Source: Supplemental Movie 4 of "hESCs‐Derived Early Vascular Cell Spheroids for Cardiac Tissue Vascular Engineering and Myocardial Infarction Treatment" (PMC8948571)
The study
The authors differentiate human embryonic stem cells (line H9) into early vascular cells (EVCs) and cardiomyocytes, combine them in 3D culture in hydrogel, and test how the resulting tissues form and function.

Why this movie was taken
It is part of the basic description of the co-culture tissue the authors call a vascularized cardiac organoid. Cardiomyocytes and EVCs (7:3, 10,000 cells) were aggregated in a hanging drop for 2 days, embedded in Collagen I-Matrigel with vascular growth factors, then cut out of the gel and cultured floating in low-attachment wells until rounded and encapsulated. One such organoid is filmed in a single bright-field view (10×). There is no fluorescent marker; contrast comes only from transmitted light. No treatment during filming is stated. No clock or scale bar is visible in the frames supplied; the age of the organoid and the frame interval are not stated. About half of the 597 frames are repeats.

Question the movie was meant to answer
Does the extracted organoid show any movement of its own, and if so, where and with what timing?

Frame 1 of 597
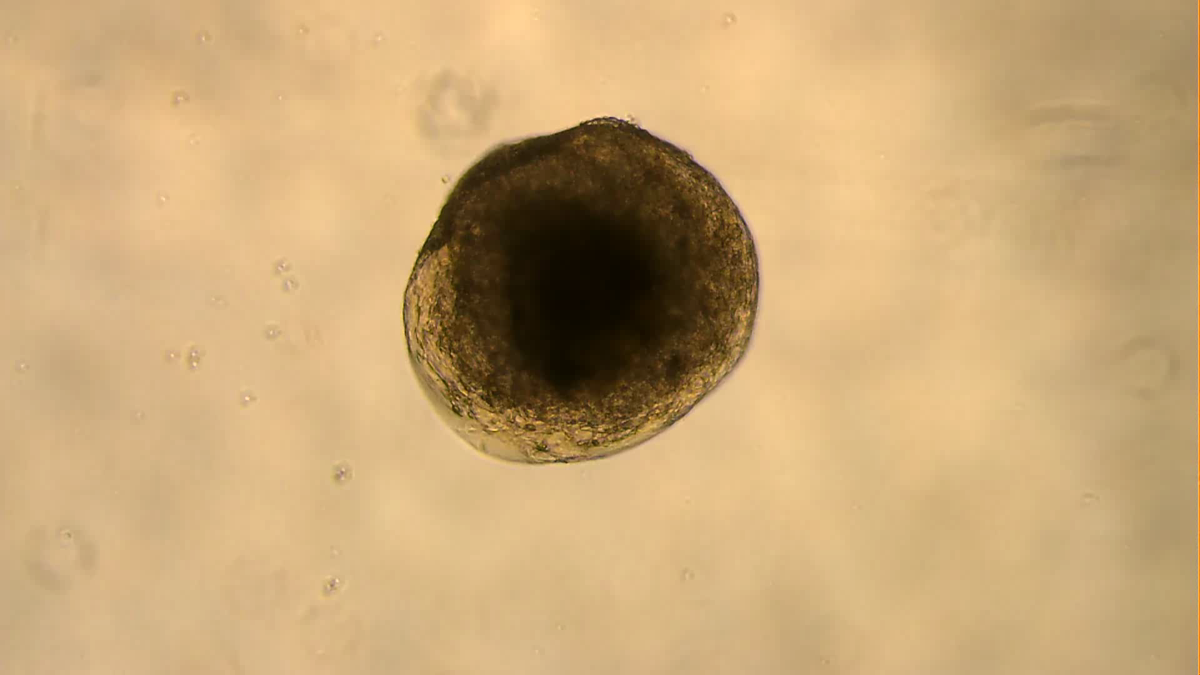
The organoid is a compact tissue of human cardiomyocytes and early vascular cells, rounded and enclosed after being cut from its collagen-Matrigel bed. Its dense core transmits almost no light, as expected where cells are packed many layers deep. Toward the edge the tissue thins into a paler rim of elongated cells lying along the surface; on one side a nearly clear crescent separates them from a smooth outer boundary, probably residual matrix or a thin covering sheet. A darker cap of tissue thickens the shoulder about a quarter-turn round the edge from that crescent, with a pale wedge of thin tissue between the two. Without a marker, none of these regions can be assigned to cardiomyocytes or vascular cells.

In other stem-cell-derived heart tissue, immature cardiomyocytes fire spontaneously. Each action potential admits calcium, which triggers further release from internal stores and drives actin-myosin shortening, while gap junctions pass the excitation on so that neighbours contract together. Early vascular cells can give rise to endothelial cells and pericytes, which do not beat but would be pulled along by contracting neighbours.

The film tests whether such a rhythm survives here, and whether it engages the whole organoid or only part of it. The tissue is intact with a continuous outline, but one still image cannot tell whether it is relaxed, contracting or quiescent.

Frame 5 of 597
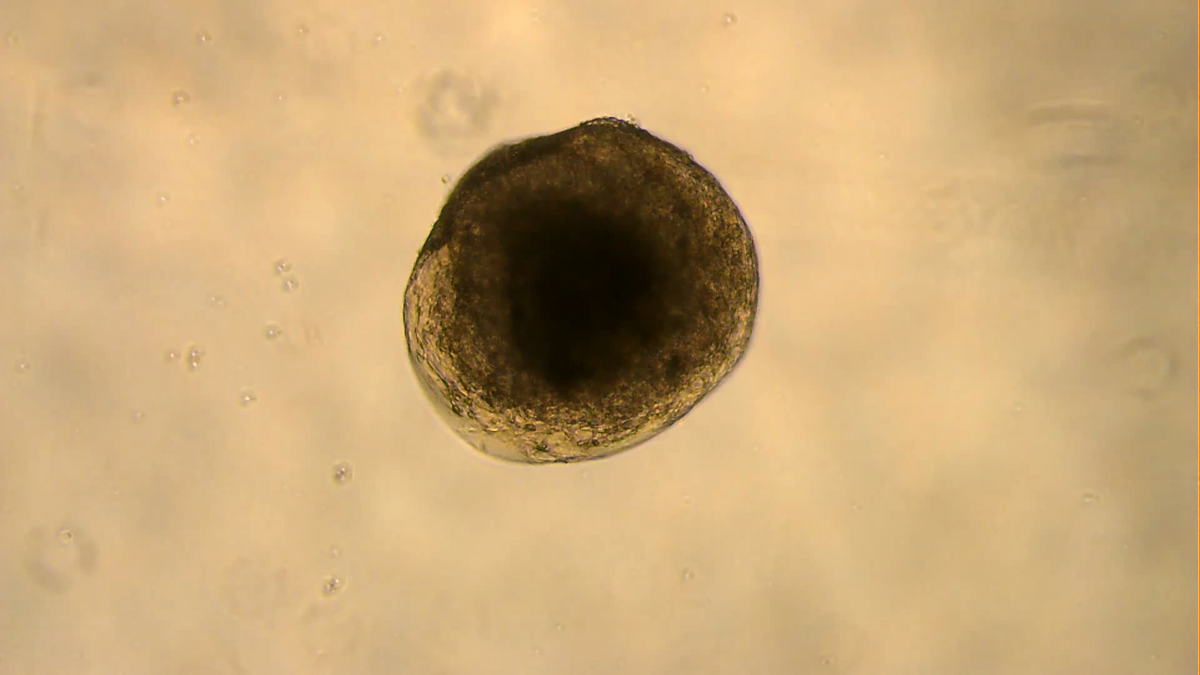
The organoid holds still over this short stretch: its outline, the dark shoulder cap, the elongated rim cells and the clear crescent all keep their positions, and I see no shortening that stands out from frame-to-frame flicker. Five frames are a very short sample, so the stillness does not show that the tissue cannot beat.

If its cardiomyocytes are spontaneously active, they are probably between beats. In other stem-cell-derived cardiomyocytes, calcium is pumped back into stores and out of the cell during this pause, the myofilaments stay relaxed, and the membrane drifts slowly toward the next firing threshold, none of which bright-field can show. A quiescent tissue, or contraction too weak or too deep in the opaque core to move the rim, would look the same. This resting shape gives a provisional baseline against which any later inward pull can be judged.

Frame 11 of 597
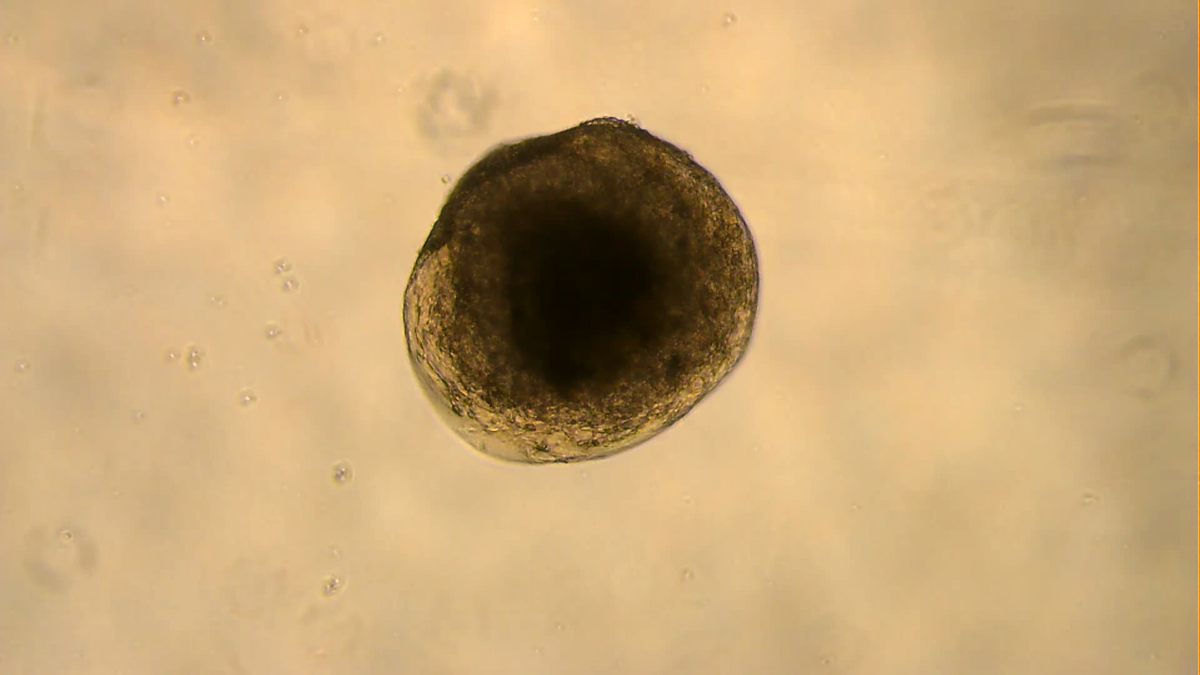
The organoid remains mechanically quiet: from frame 5 to 11 the dark shoulder cap, the elongated rim cells and the clear crescent keep their positions, and no part of the edge pulls inward and recovers. Debris lying well clear of the tissue also stays in place, so the freely cultured organoid is not visibly drifting or being rocked by the medium. That makes the resting shape a firmer baseline, because a later shift of the rim relative to this distant debris would more likely come from the tissue itself. The small particle just off the shoulder is a weaker reference, because it lies close enough to be attached to the tissue or carried along by it.

The stillness fits cardiomyocytes in a pause between beats, but equally a silent tissue or shortening too small to reach the rim. With so few frames and no known interval, it sets no limit on beat rate.

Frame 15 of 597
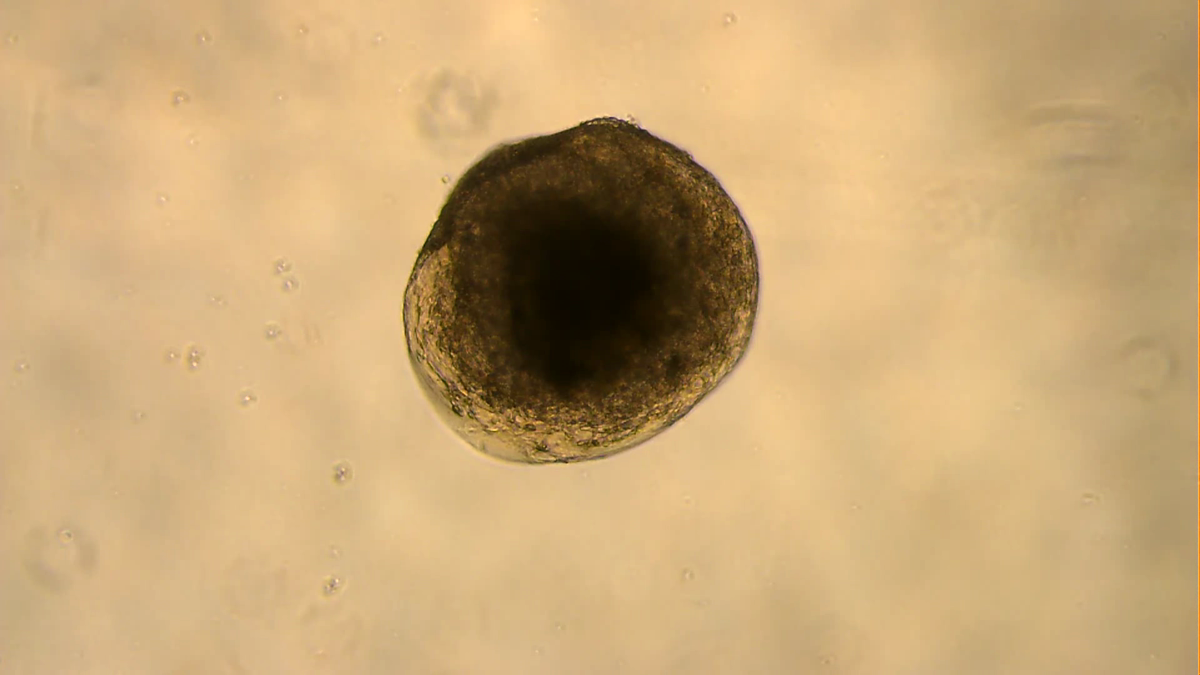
The organoid stays at rest from frame 11 to 15: the shoulder cap, the elongated rim cells and the clear crescent keep their places relative to one another and to the particle beside the shoulder, with no inward pull and recovery. Neither a contraction of the whole tissue nor a local twitch in the paler rim, where cell outlines are clearest, rises above the flicker.

The unchanged shape shows only that the visible tissue is not shortening, or holding a changing tension, at these moments. A long pause between spontaneous beats remains possible, as does electrical firing too weakly coupled to force to deform the surrounding cells and matrix. The opaque core could also hide small movements, so this interval does not separate those possibilities from a silent tissue.

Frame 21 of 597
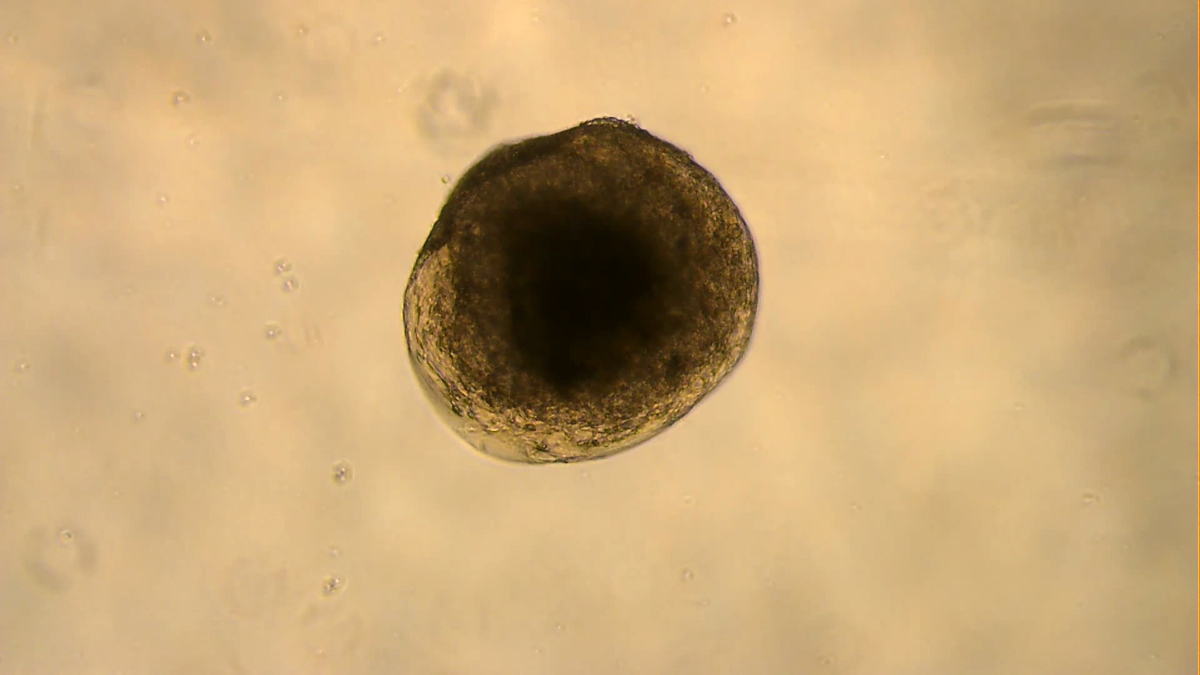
The organoid stays mechanically silent from frame 15 to 21: its free edge, the mottled tissue just inside it and the elongated rim cells hold their positions, with no shortening and recovery above the flicker. The side opposite the clear crescent, where the edge is sharp enough to reveal a small inward pull, is as still as the shoulder.

Both flanks therefore keep the baseline shape, with no sign of slow tightening or relaxation. If the cardiomyocytes do beat, this stretch probably still lies within one diastolic pause, with cross-bridge force low and the tissue's shape held by passive tension in cells and matrix. Sparse pacemaking, poor coupling or a silent tissue would look the same, and twenty-one frames are a short sample of unknown duration.

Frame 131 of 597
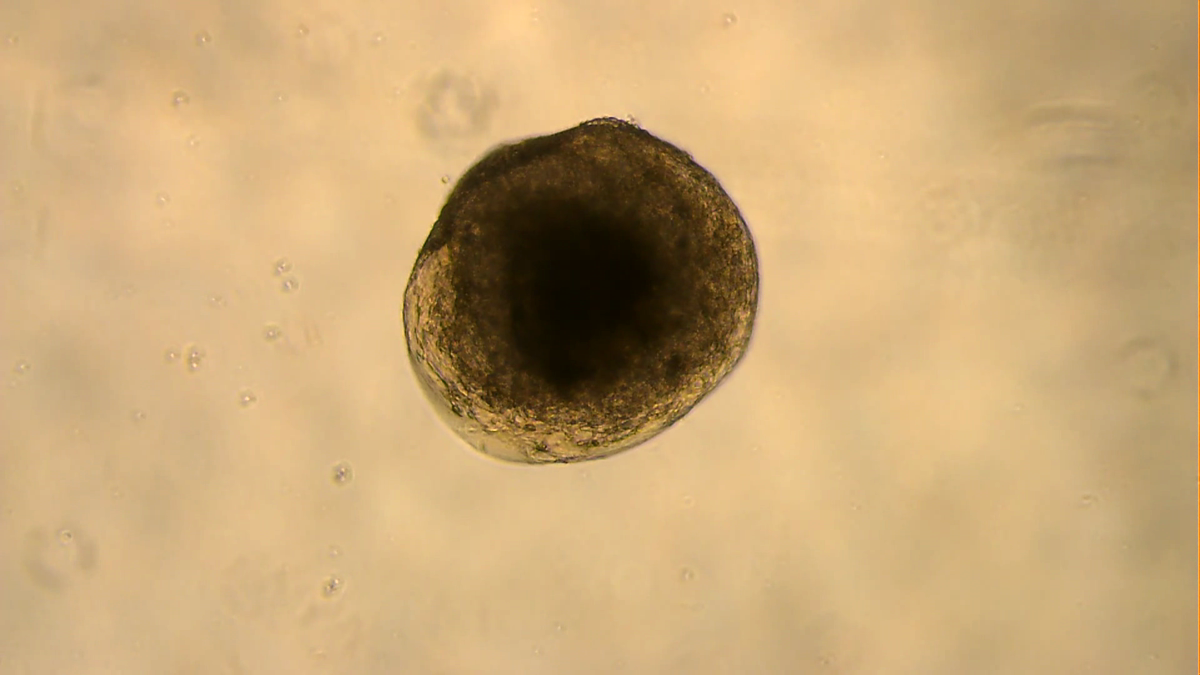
The organoid beats once in this interval, so its cardiomyocytes probably have working excitation and contractile machinery. From about frame 62 the shoulder cap draws inward, reaching its greatest displacement at about frame 68, roughly 1% of the organoid's width. The cap is halfway back by about frame 76 and only about a tenth short of its starting position by frame 100. This fast inward pull and slower return fit actin-myosin shortening followed by calcium removal, myofilament relaxation and elastic recoil, though calcium and voltage are not reported here.

The movement involves the whole visible organoid. The elongated rim cells, pale wedge and dark spots inside the rim shift by a third to half as much, in roughly the direction the cap moves, and the flank opposite the cap is pushed outward rather than pulled in. All regions start within one or two frames of each other. Distant debris stays still, which argues against a knock to the stage, while the particle beside the shoulder moves with the tissue and is probably attached.

The cap deforms most, so force may be concentrated there, with the remaining tissue carried along or rocked on its support. Near-simultaneous movement does not show that every region contracts. By frame 131 the tissue is at rest again, without contracture.

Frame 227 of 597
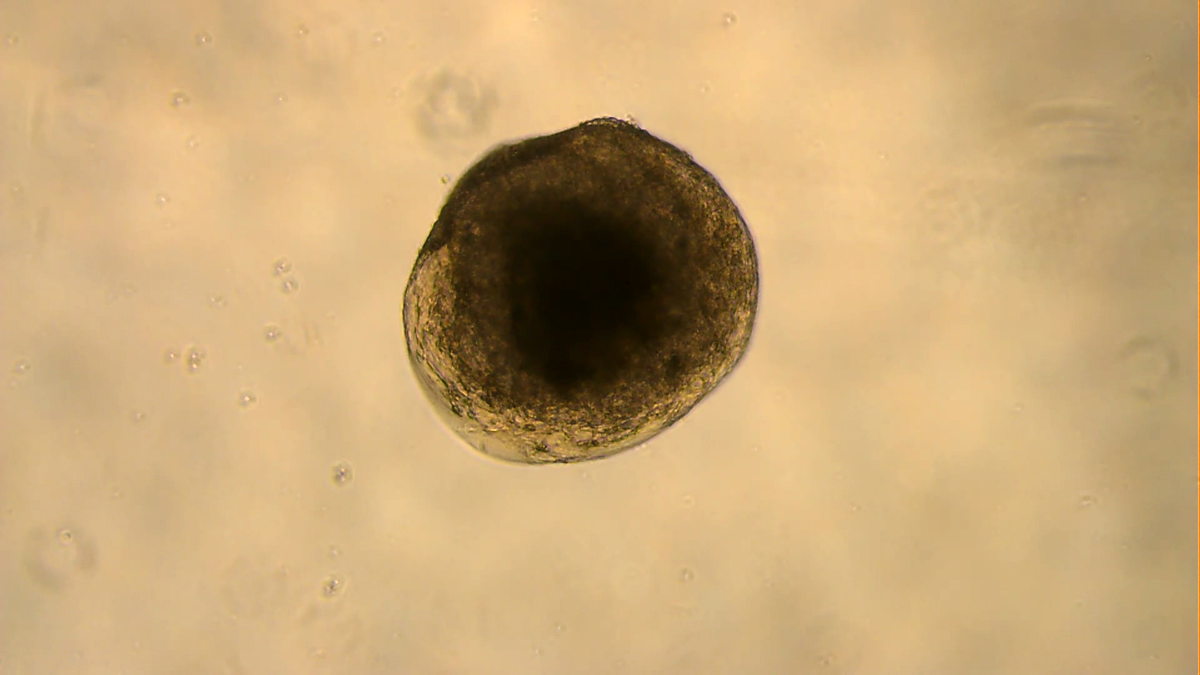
The organoid stays relaxed from frame 131 to 227, in a long pause after its single beat. The shoulder cap, the sharp free edge, the elongated rim cells and the dark spots just inside the rim hold their places, with no further inward pull and recovery. The tissue has not compacted, relaxed to a larger size or gone into sustained contracture.

The pause is informative because a beat like the earlier one, which moved the rim as well as the cap, would be plain here. Movement of even a tenth of that size should stand out, so weak whole-organoid beats are unlikely too. The cardiomyocytes have probably completed relaxation, with calcium back at diastolic levels and passive tension holding the shape. Slow pacemaking could explain so long a rest, as could pacemaker firing that fails to spread through vascular cells and matrix. Local activity confined to the opaque core remains possible; bright-field cannot show whether the cells are firing electrically.

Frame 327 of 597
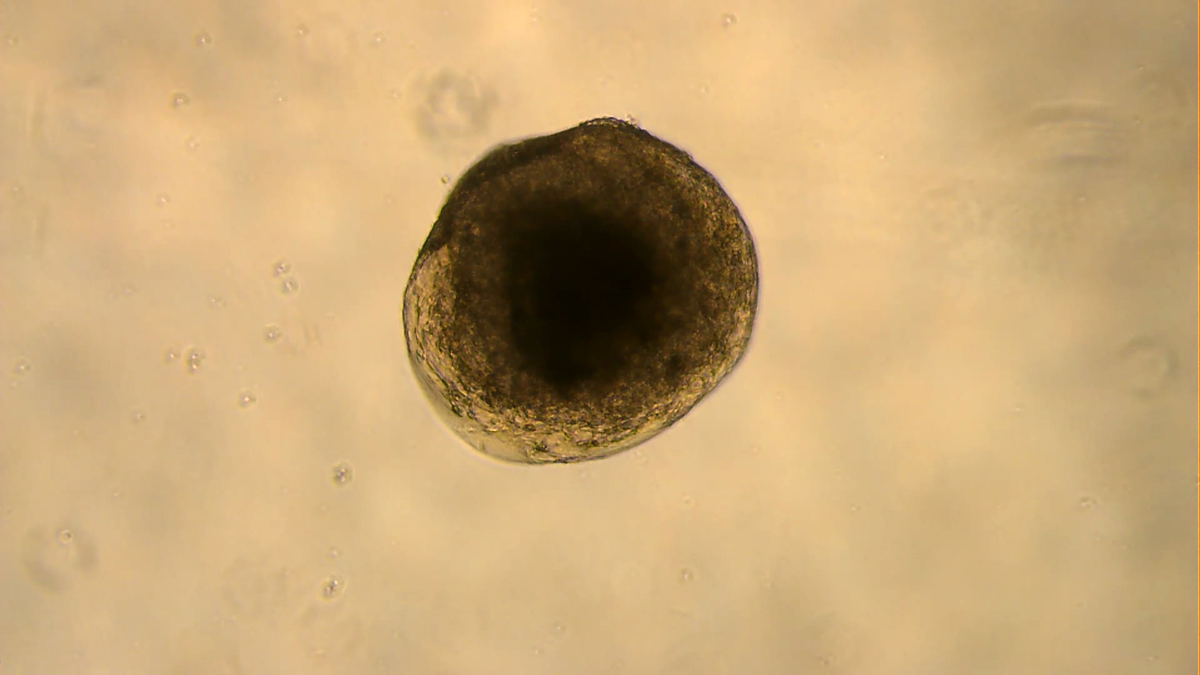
The organoid remains in the same diastolic pause from frame 227 to 327. Its free edge, shoulder cap, elongated rim cells and the dark spots inside the rim hold their spacing, and no beat resembling the one at frame 68 occurs, even at a tenth of its size. The fine texture just inside the free edge also stays equally sharp, giving no sign that this part of the tissue is lifting or sinking through focus as it might if it shortened along the viewing axis.

The rest has now lasted many times longer than the beat itself, so incomplete mechanical relaxation is an unlikely reason for the wait. A slow drift of the pacemaker cells toward threshold, or excitation that usually dies out before recruiting enough tissue, would fit better. Contraction by a few weakly coupled cardiomyocytes could still be absorbed by neighbouring cells and matrix in the opaque core. A permanently silent tissue is excluded by the earlier beat.

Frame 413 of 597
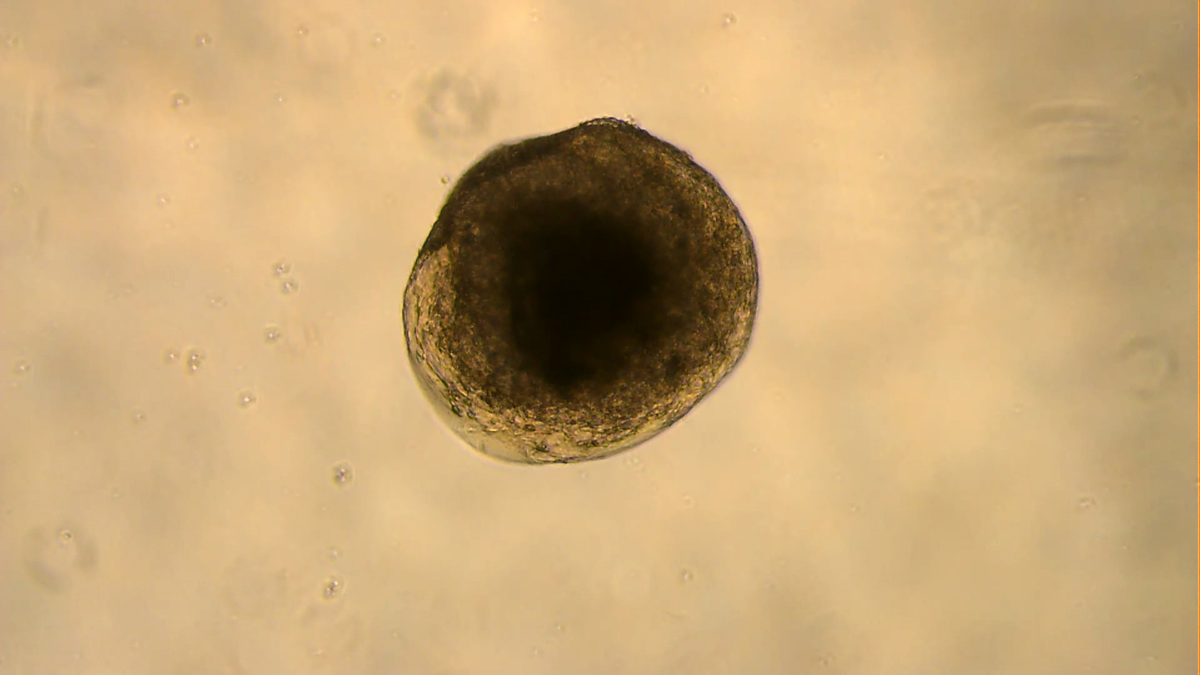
The organoid is still resting from frame 327 to 413: the two dark spots inside the free edge, the elongated rim cells, the shoulder cap and the border of the opaque core hold their spacing, so the tissue has not compacted, swollen or gone into sustained contracture. No shortening and recovery appears at the rim or between the dark spots and the core.

That spacing is a useful test, because a contracting core should tug the semi-transparent tissue around it even if the outer boundary barely moved. The earlier beat displaced this inner tissue along with the cap and rim, so its constancy now weakens the idea of regular core contractions hidden by a compliant edge. Displacement too small to resolve could persist if only a few cells shorten. The lack of intermediate, partial movements suggests that this tissue either contracts as a mechanically connected whole or stays visibly at rest, although one beat is too few to establish that.

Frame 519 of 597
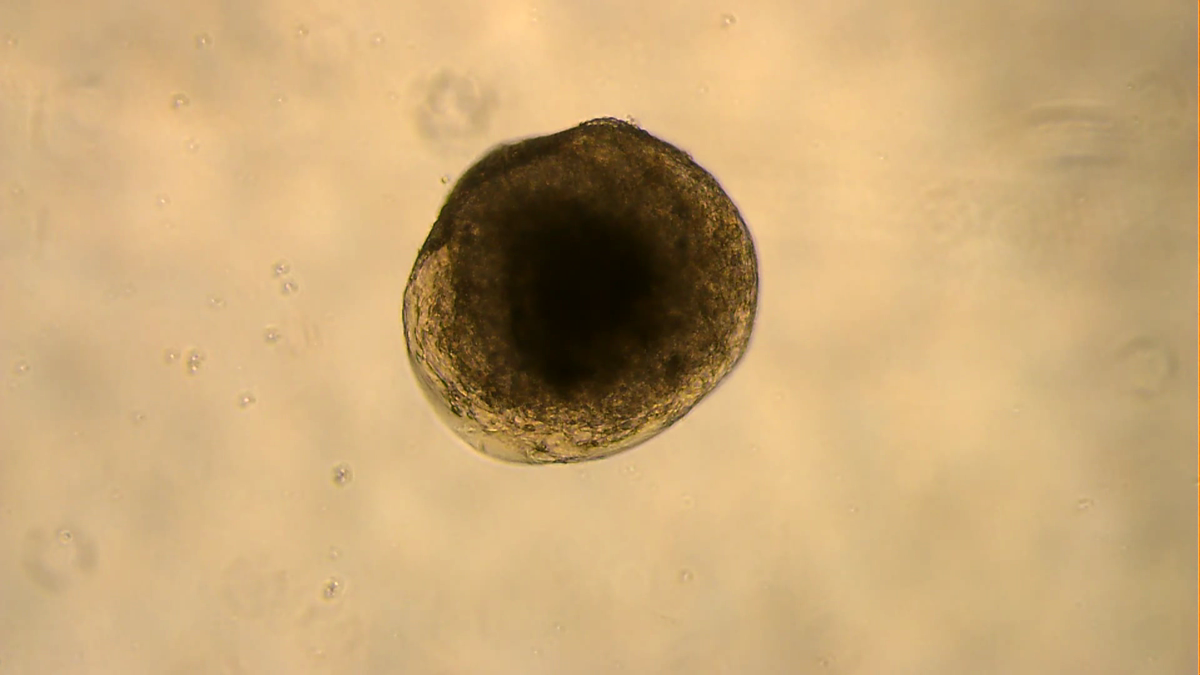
The organoid keeps its resting form from frame 413 to 519, with no net compaction, swelling or sustained contracture and no beat. The junction where the thick shoulder cap meets the pale wedge of thinner tissue is informative here: if cap cells shortened, the more compliant tissue beside them should stretch, yet the wedge keeps its width and angle and the cap does not draw inward as it did around frame 68.

Strong local contraction of the cap that the adjoining thin tissue absorbs is therefore unlikely in this interval. Small twitches remain possible, because immature cardiomyocytes probably generate little force and a few active cells may be loaded by many passive neighbours and matrix. With about 450 frames now elapsed since the beat, the tissue beats either very slowly or only occasionally; a single event cannot distinguish a slow rhythm from an isolated contraction. The maintained shape shows that cells and matrix hold together mechanically through this rest.

